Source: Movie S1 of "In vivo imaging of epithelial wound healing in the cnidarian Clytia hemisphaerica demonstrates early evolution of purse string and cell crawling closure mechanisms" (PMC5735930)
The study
The authors wound the single layer of flat, transparent epithelial cells covering the exumbrella (upper bell surface) of live 2–3 week old medusae, usually by gentle abrasion with a pulled glass pipette. They relax the animals in tricaine and film the wounds. Below the cells lie a basement membrane and the mesoglea (jelly).

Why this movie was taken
It is a drug-treatment test. The animal was treated with hydroxyurea, used here to block cell division (20 mM in the paper's cell division assay). Imaging is label-free DIC, a single grey-scale view with no fluorescent marker; grey relief shows edges and surface texture, not a specific molecule. Frames were taken every 12–13 s and the stated duration is 11 min. No clock is printed, and the file seems to hold more distinct frames than that interval implies, so exact timing is unsure. Scale bar 50 µm (printed "50 uM").

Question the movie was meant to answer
How does an epithelial wound behave over time when cell division is blocked?

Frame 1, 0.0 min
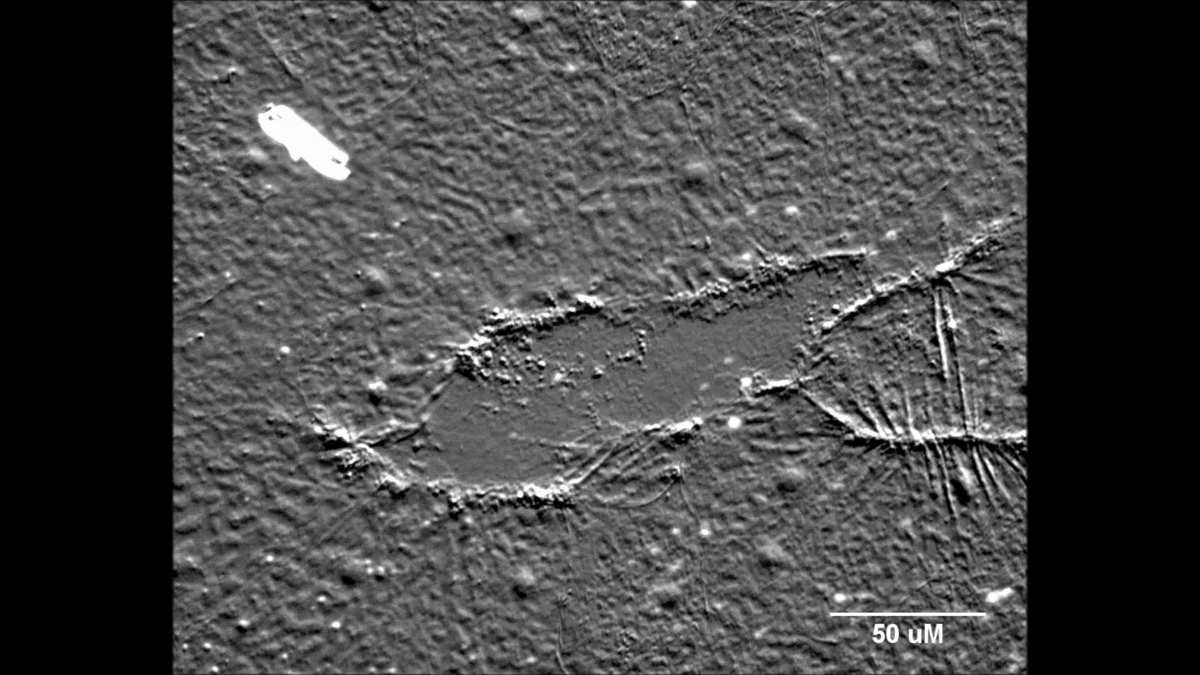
The exumbrella of this medusa is covered by one layer of thin, flat epithelial cells, each about 50 µm across (PMC10620158), joined edge to edge and resting on a basement membrane over the mesoglea. The sheet seals the jelly from seawater, so a breach must be covered quickly. In small Clytia wounds, marginal cells are known to extend lamellipodia over the exposed membrane, and an actin cable contracts once the fronts meet (PMC13329811). Hydroxyurea inhibits ribonucleotide reductase, starving DNA synthesis and so blocking the cell cycle, which tests whether existing cells can cover the gap alone.

The wound is open now: an elongated gap roughly 130 µm long and 40 µm wide, two to three cell widths long, breaks the sheet, and the smooth surface inside it is probably exposed basement membrane. One frame cannot tell whether cells were scraped off or the tense sheet tore and its edges pulled back, as described for other small Clytia wounds. Granular material along the margin and in patches inside is probably remains of damaged cells. Near the narrow end a faint arc bulges a few micrometres ahead of the lower margin, possibly an early lamellipodium. Beyond that end, ridges with fine lines running across them suggest folded or tensed tissue, perhaps a scratch that has already drawn together. DIC cannot show actin or confirm that division is blocked.

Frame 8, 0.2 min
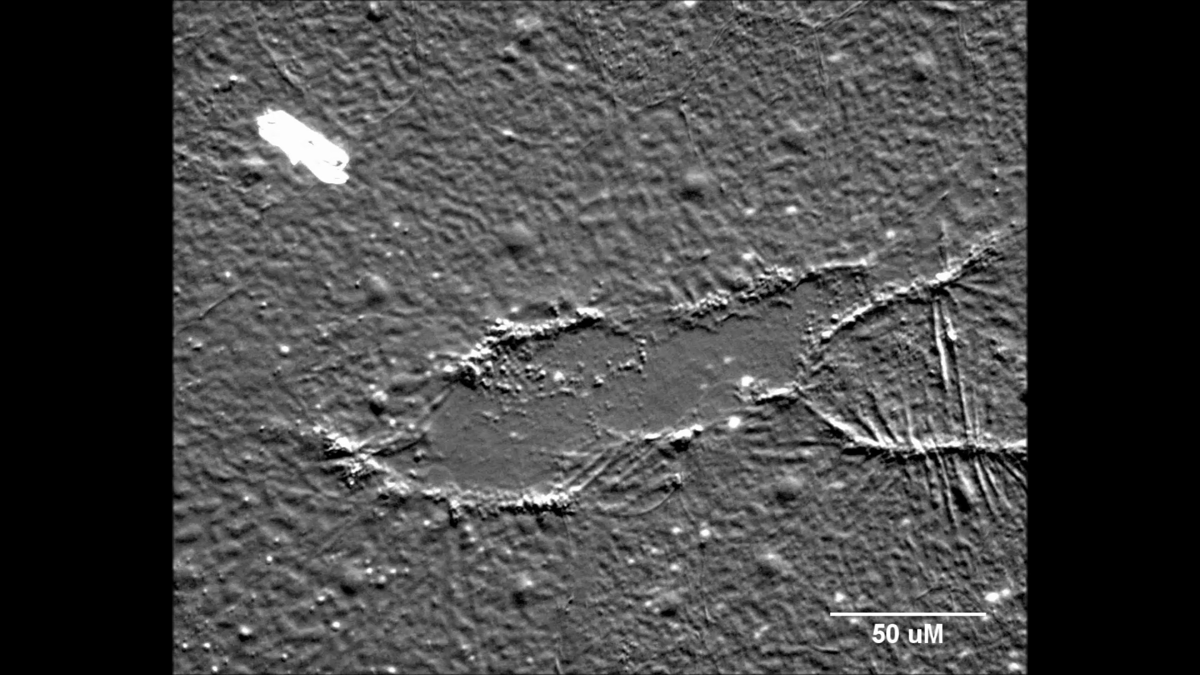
The marginal cells are already moving in. Within this one 12-second step the granular rims approach each other by about 1 µm, and the epithelium 20-25 µm behind each rim moves inward too, by about half a micrometre per side. Granules on the bare surface keep their spacing, so it is the sheet that moves and not the jelly that shrinks. This small gain sits on a slide of about 3 µm shared by the wound and the whole bell surface, best read as residual movement of the relaxed animal or drift. About 1 µm in 12 seconds, shared between two margins, is fast but plausible for spreading or retracting cells.

Along part of the margin, a fine ragged contour lies on the bare surface just ahead of the granular rim. It may be the thin front of living marginal cells, with the granules resting on or behind it, which would make the rim a poor marker of the true edge. Whether the cells crawl or are pulled cannot be told yet.

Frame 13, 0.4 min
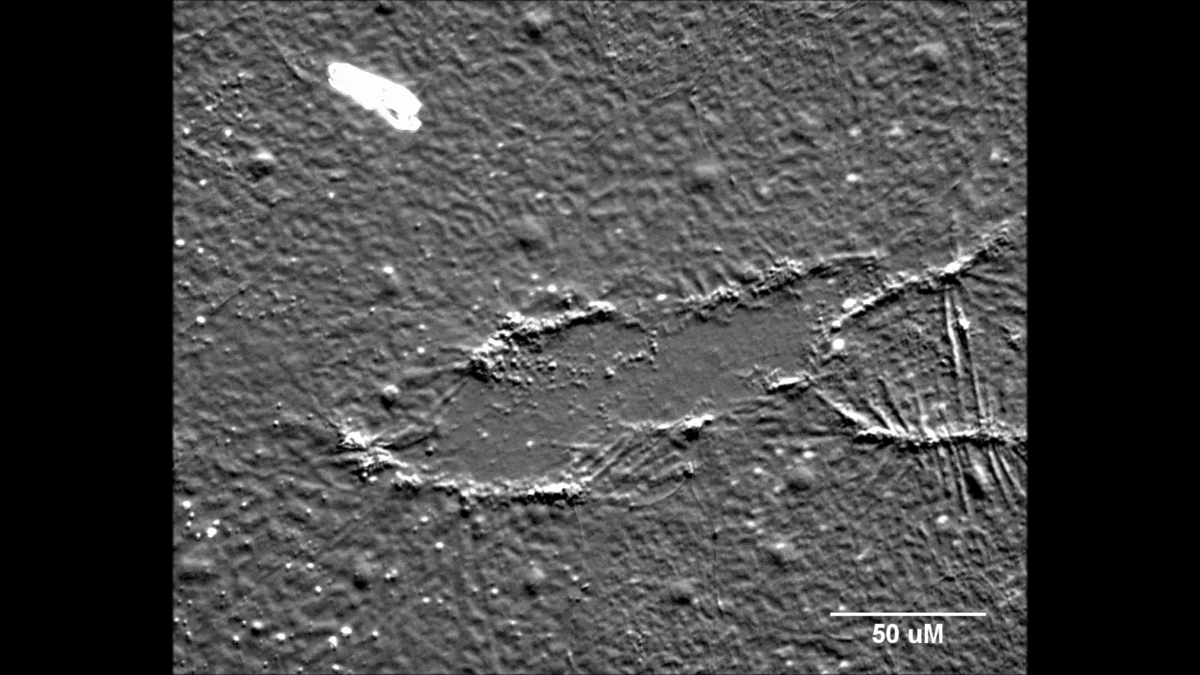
Both margins keep moving inward at the same pace, another 1 µm or so in this single step, although a larger shared slide of 4-5 µm hides it. The opposing rims carry the epithelium behind them: tissue 20-25 µm back on the two sides has converged by nearly 1 µm more. Granules on the bare surface hold their spacing to within about 0.3 µm, so the narrowing is not deformation of the jelly. Both sides have gained about equally since the start.

The shared slide points to residual animal movement or drift. The large fragment over the intact sheet travels nearly 30 µm, and small particles also change position, so these are probably loose material carried by the water, not epithelial cells migrating.

The ragged contour ahead of the granular rim is less distinct here and cannot be followed reliably, so whether it is a living cell front remains open. So brief an interval cannot reveal any effect of blocked division.

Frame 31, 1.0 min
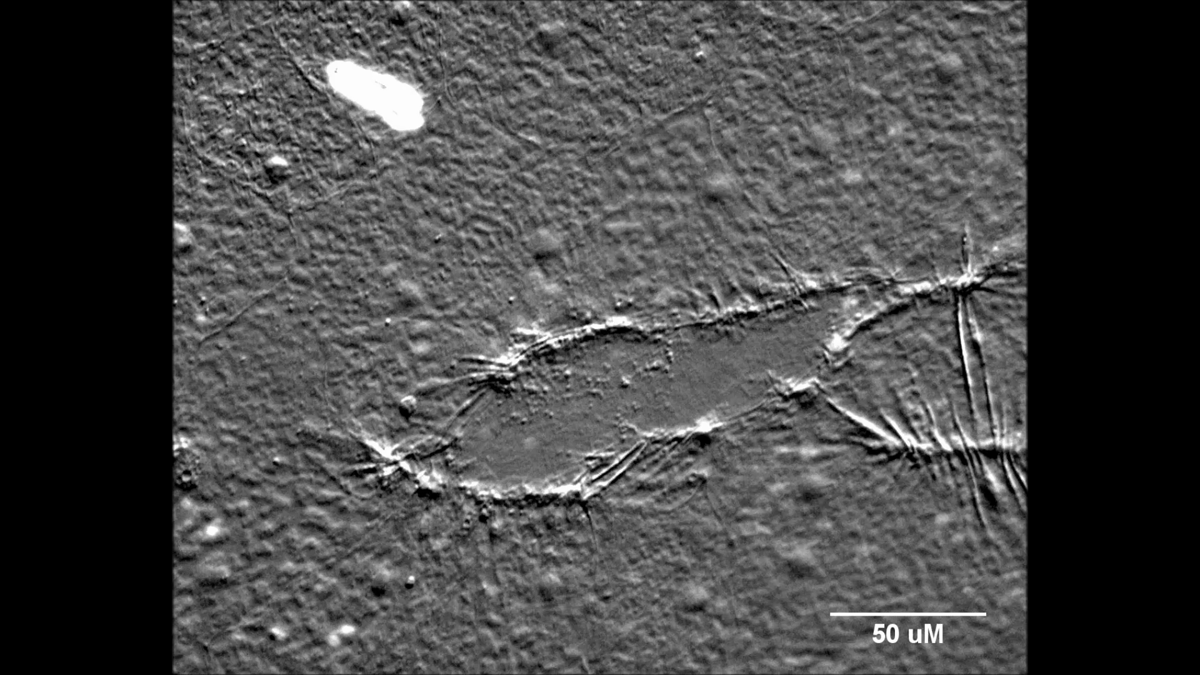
The marginal cells advance steadily over the exposed surface, and the sheet behind them comes along. The rims converge by about 3-4 µm more, roughly 1 µm in every 12-second step, leaving the wound near 34-35 µm wide at its middle. Measured against granules that stay put on the basement membrane, the two long edges gain about 2 µm each, beyond a slide of 6-7 µm shared by sheet and granules. Epithelium 20-25 µm behind the rims moves in by about 1.5 µm per side, and tissue some 80 µm away on the upper side by about 1 µm. Displacement that fades with distance means that the sheet is being stretched toward the gap. The blunt tip pulls in about 2 µm along the wound.

In the last step the thick granular rim gives way to a smoother contour with sharp folds radiating into the sheet. Most of that is focus dropping from the particles into the epithelium, so it is not evidence of a sudden contraction. At this plane thin, curved fronts can be made out ahead of the lower rim, probably lamellipodia. A combined rate of about 5-6 µm per minute leaves no time for new cells to matter.

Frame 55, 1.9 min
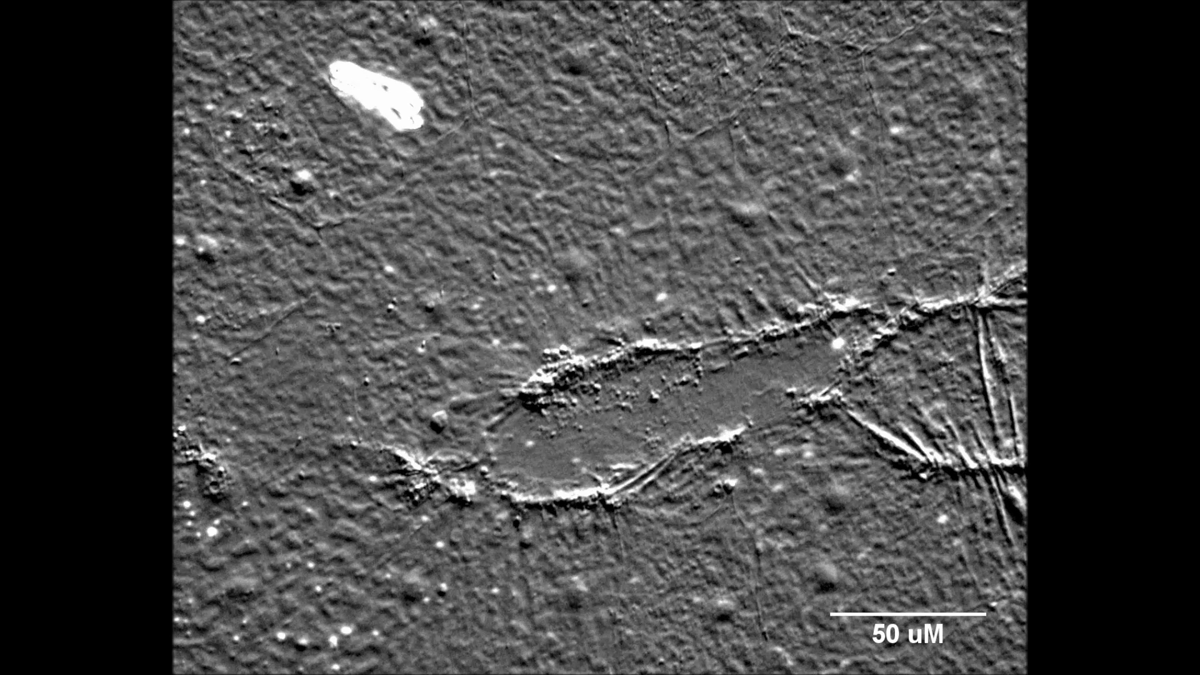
Both margins keep advancing over the exposed surface, so existing marginal cells are covering the gap. Granules in the wound serve as substrate landmarks: they slide about 10 µm with the surrounding sheet, and relative to them each long edge gains roughly 2-3 µm. The bare area narrows by about 4 µm, to around 30 µm mid-wound, gradually, while the shared slide is largest in the last step. Epithelium 20-25 µm behind the rims moves in by about 1.5-2.5 µm, so much of the margins' gain is shared with the sheet behind them. Gains on both sides argue against simple drift or one-sided recoil.

Thin curved fronts now show on the smooth surface ahead of the lower rim, both near the blunt end and in the bay toward the narrow end, where one lies several micrometres in front of the thick edge and has moved forward. They are probably lamellipodia, which favours crawling. The margin looks beaded again, with a rounded cluster along the upper edge, probably cell remains gathered by the advancing front. Folds behind that edge look softer, but focus has changed too. The ridges beyond the narrow end persist, so that tissue probably remains strained. No dividing cells are recognisable, and none are needed.

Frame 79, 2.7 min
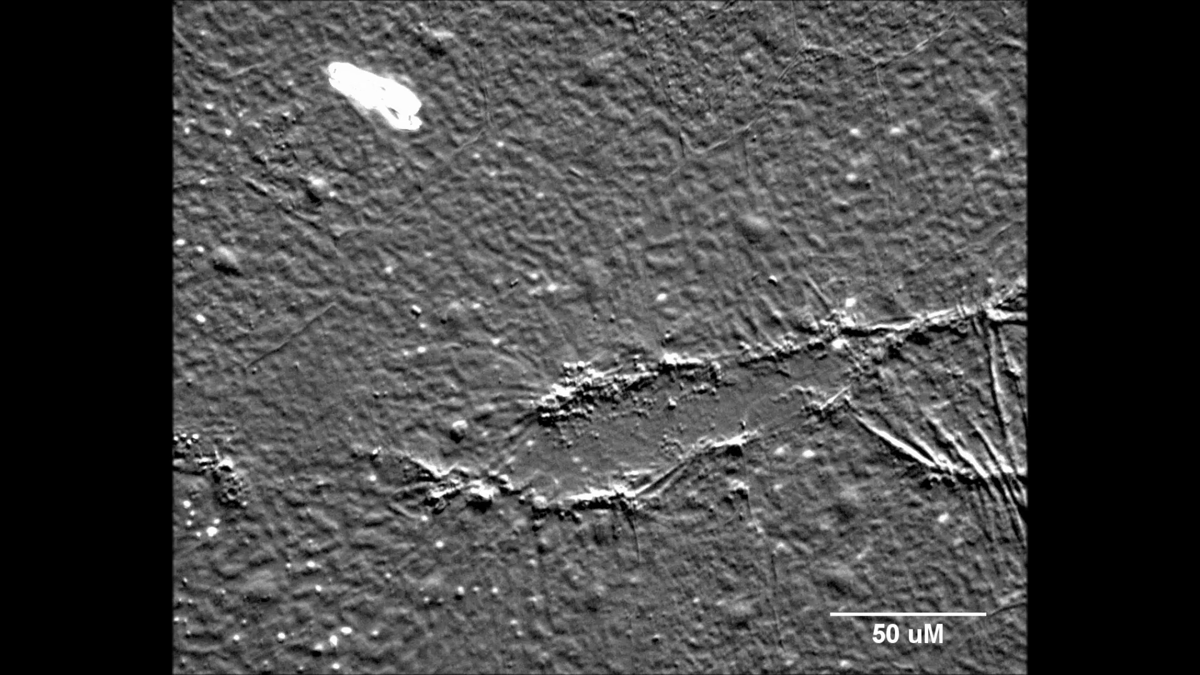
Marginal cells keep spreading inward from both sides, and the bare area narrows from about 30 to roughly 26 µm mid-wound. Against granules on the exposed surface, which slide about 6 µm with the sheet, each edge gains about 2 µm. The advance is gradual and close to 5 µm per minute in total. The epithelium 20-25 µm behind the rims moves in by 1-1.5 µm per side.

The lower margin now sends a clear thin front ahead of itself toward the narrow end: a continuous arc bridges the bay between two thicker points of the edge, up to about 10 µm in front of the rim. It has been moving over the surface granules' plane at roughly 2 µm per minute, while smaller scallops line the rim nearer the blunt end. These are probably lamellipodia on the basement membrane. In this study's solvent-control wound, similar thin fronts run ahead of a thicker edge, which strengthens the reading, although DIC cannot show actin. The upper edge has come up to a row of surface granules, consistent with the front meeting or gathering debris. Beyond the narrow end, two ridges draw closer, perhaps as facing edges zip together. Spreading of existing cells is enough to explain this progress; no divisions are recognisable.

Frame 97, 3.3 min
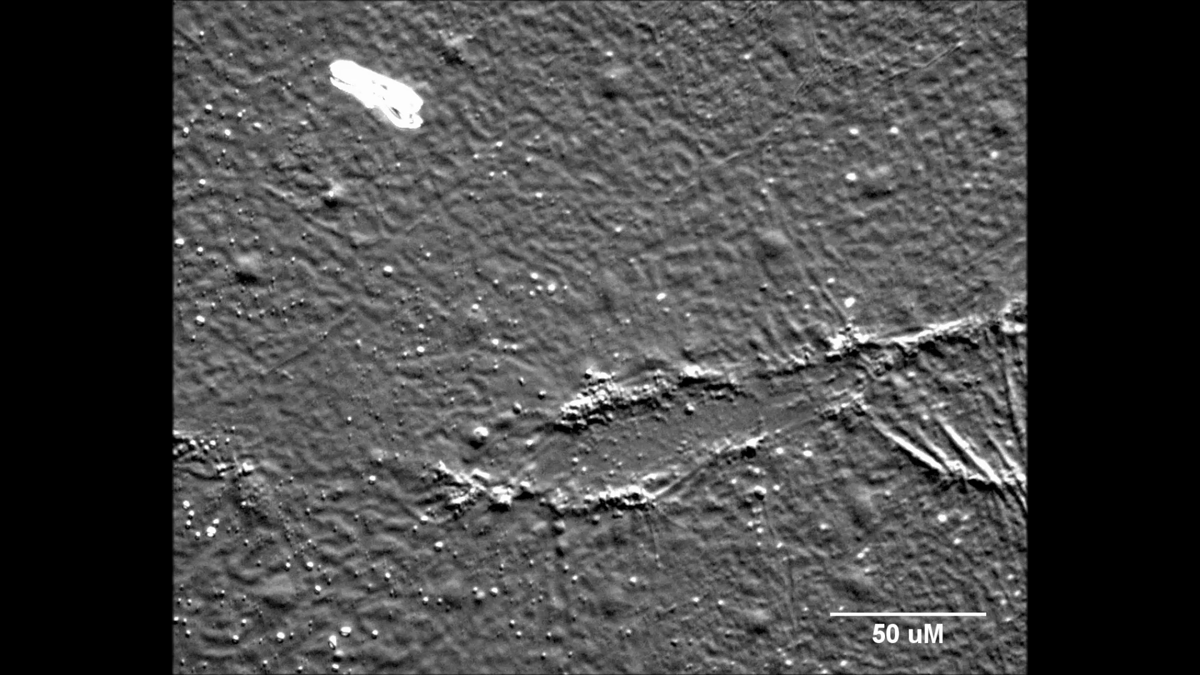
The existing cells keep covering the wound. Opposing margins are still converging, and mid-wound width falls from about 26 to roughly 23 µm. Granules on the exposed surface slide about 6 µm with the sheet, in even steps. Against them each edge gains a little under 2 µm, and epithelium 20-25 µm behind the edges moves in by more than 1 µm on both sides. On the upper side, tissue about 80 µm away has by now come roughly 4 µm closer to the wound, against about 8 µm for the edge, so a broad band of sheet is being drawn in and stretched.

At the narrow end the thin front from the lower margin has now nearly reached, and in places probably met, the one from the upper margin. Faint streaks run lengthwise across ground that was mostly smooth, as expected if thin cell fronts now cover it; a focus change adds some relief. Longer folds reach back from the upper edge, suggesting that the advancing margin tugs on cells behind it.

The large fragment and many bright particles stay put while the sheet slides, so the common shift is more likely the animal moving than stage drift. No divisions are recognisable.

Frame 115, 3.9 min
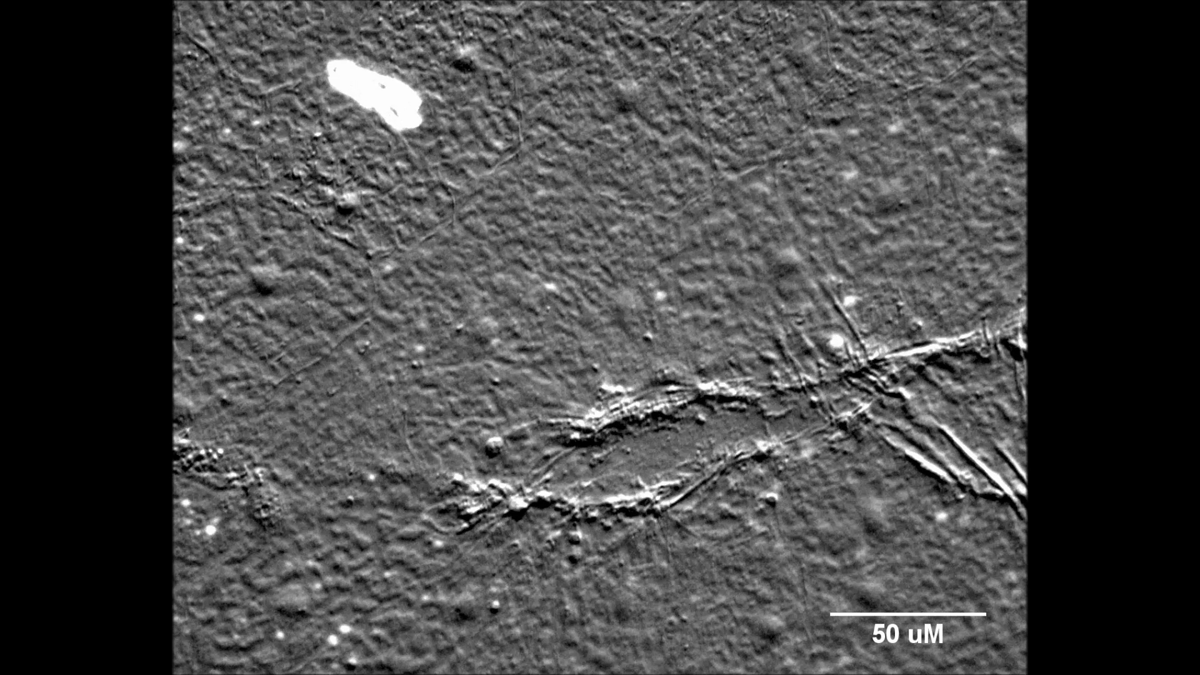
The existing cells have joined the narrow end of the wound and continue to close the rest, now about 20 µm wide at its middle, down from roughly 23 µm. Folds from the upper sheet now run across the neck to the lower edge, where thin fronts were about to meet, so the facing margins have probably made contact there. In other small Clytia wounds the tissue puckers by contraction once lamellipodia meet (PMC13329811); folds appearing where the fronts met would fit that, but focus moves off the surface particles and into the epithelium in the last step, so when they formed is uncertain.

After discounting the sheet's shared slide of 5-6 µm, the lower edge gains about 2 µm and the upper edge about 1 µm. At this plane the intact sheet shows thin lines meeting at angles, probably borders between large, flat cells. Both margins resolve into bundles of fine ridges running along the edge. Marginal tissue is probably crumpled and under tension as it is drawn inward, but crawling and contraction could both produce this. No divisions are recognisable.

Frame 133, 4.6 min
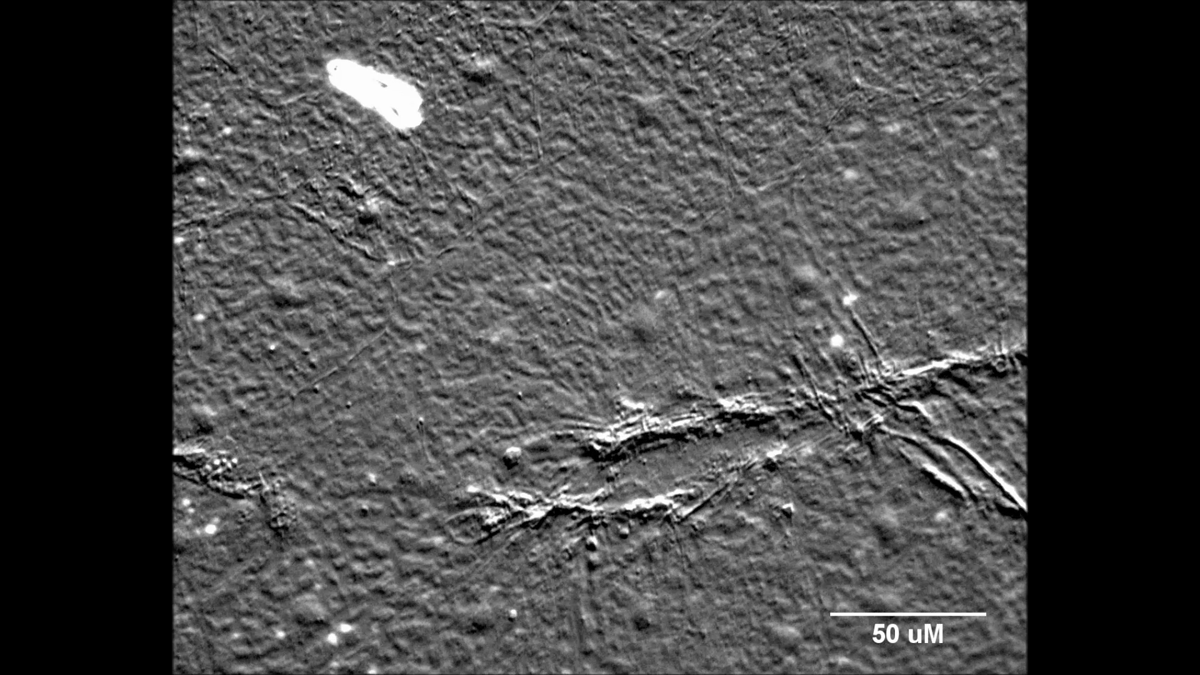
Existing cells keep closing the wound, and the narrow end stays joined. The bare area falls from about 20 to roughly 16 µm mid-wound as the margins converge by about 3 µm, and the epithelium 20-25 µm behind them converges by about 2 µm, so most of the gain is again shared with the sheet. The pace, about 5 µm per minute, is the same as before, on top of a slide of about 7 µm. The granules that marked the basement membrane have nearly all been reached by the upper margin, so the two sides' shares can no longer be separated well.

The folds that cross the neck keep their arrangement, and lengthwise streaks fill most of the space beside it, probably thin cell fronts or wrinkles where facing margins have met or overlapped. Closure therefore combines edge advance with joining that spreads from the narrow end, though DIC cannot show new junctions. Persistent folds behind the upper edge suggest that the sheet is still being pulled inward, by crawling, contraction or both. No divisions are recognisable, and the advance shows no sign of stalling.

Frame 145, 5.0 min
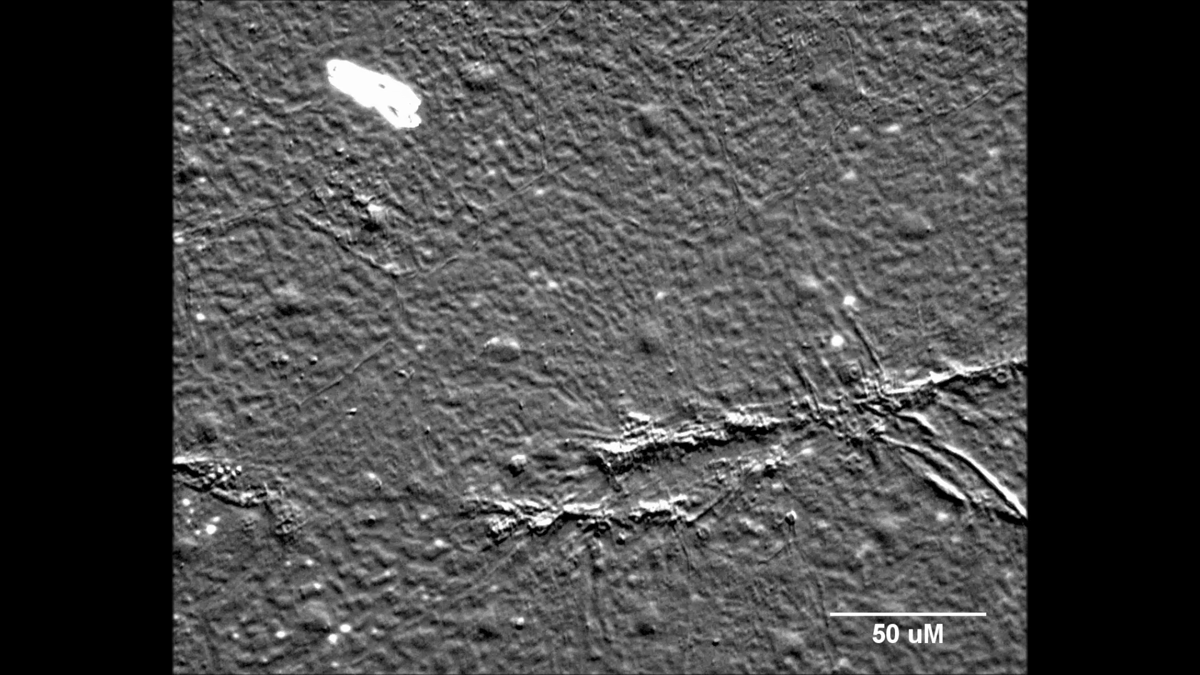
Existing cells keep closing the wound: mid-wound width falls from about 16 to roughly 14-15 µm. The gain is small only because the interval is short; the margins converge by nearly 2 µm in about 25 seconds, some 4 µm per minute, close to the earlier pace. The epithelium 20-25 µm behind them converges by about 1 µm, so the surrounding sheet is still following. The sheet as a whole slides about 3 µm. A focal change alters how thick the edges look, so the width is approximate.

At the narrow end, the folds crossing between the margins persist, although they now look broken and beaded. The tissue there has not sprung back, which fits facing cells staying joined or overlapped. The lower edge beside it is more diffuse and granular, perhaps thin cell fronts carrying debris. Fine folds still run back from the lower margin, so the sheet behind it is probably under pull. No divisions are recognisable.

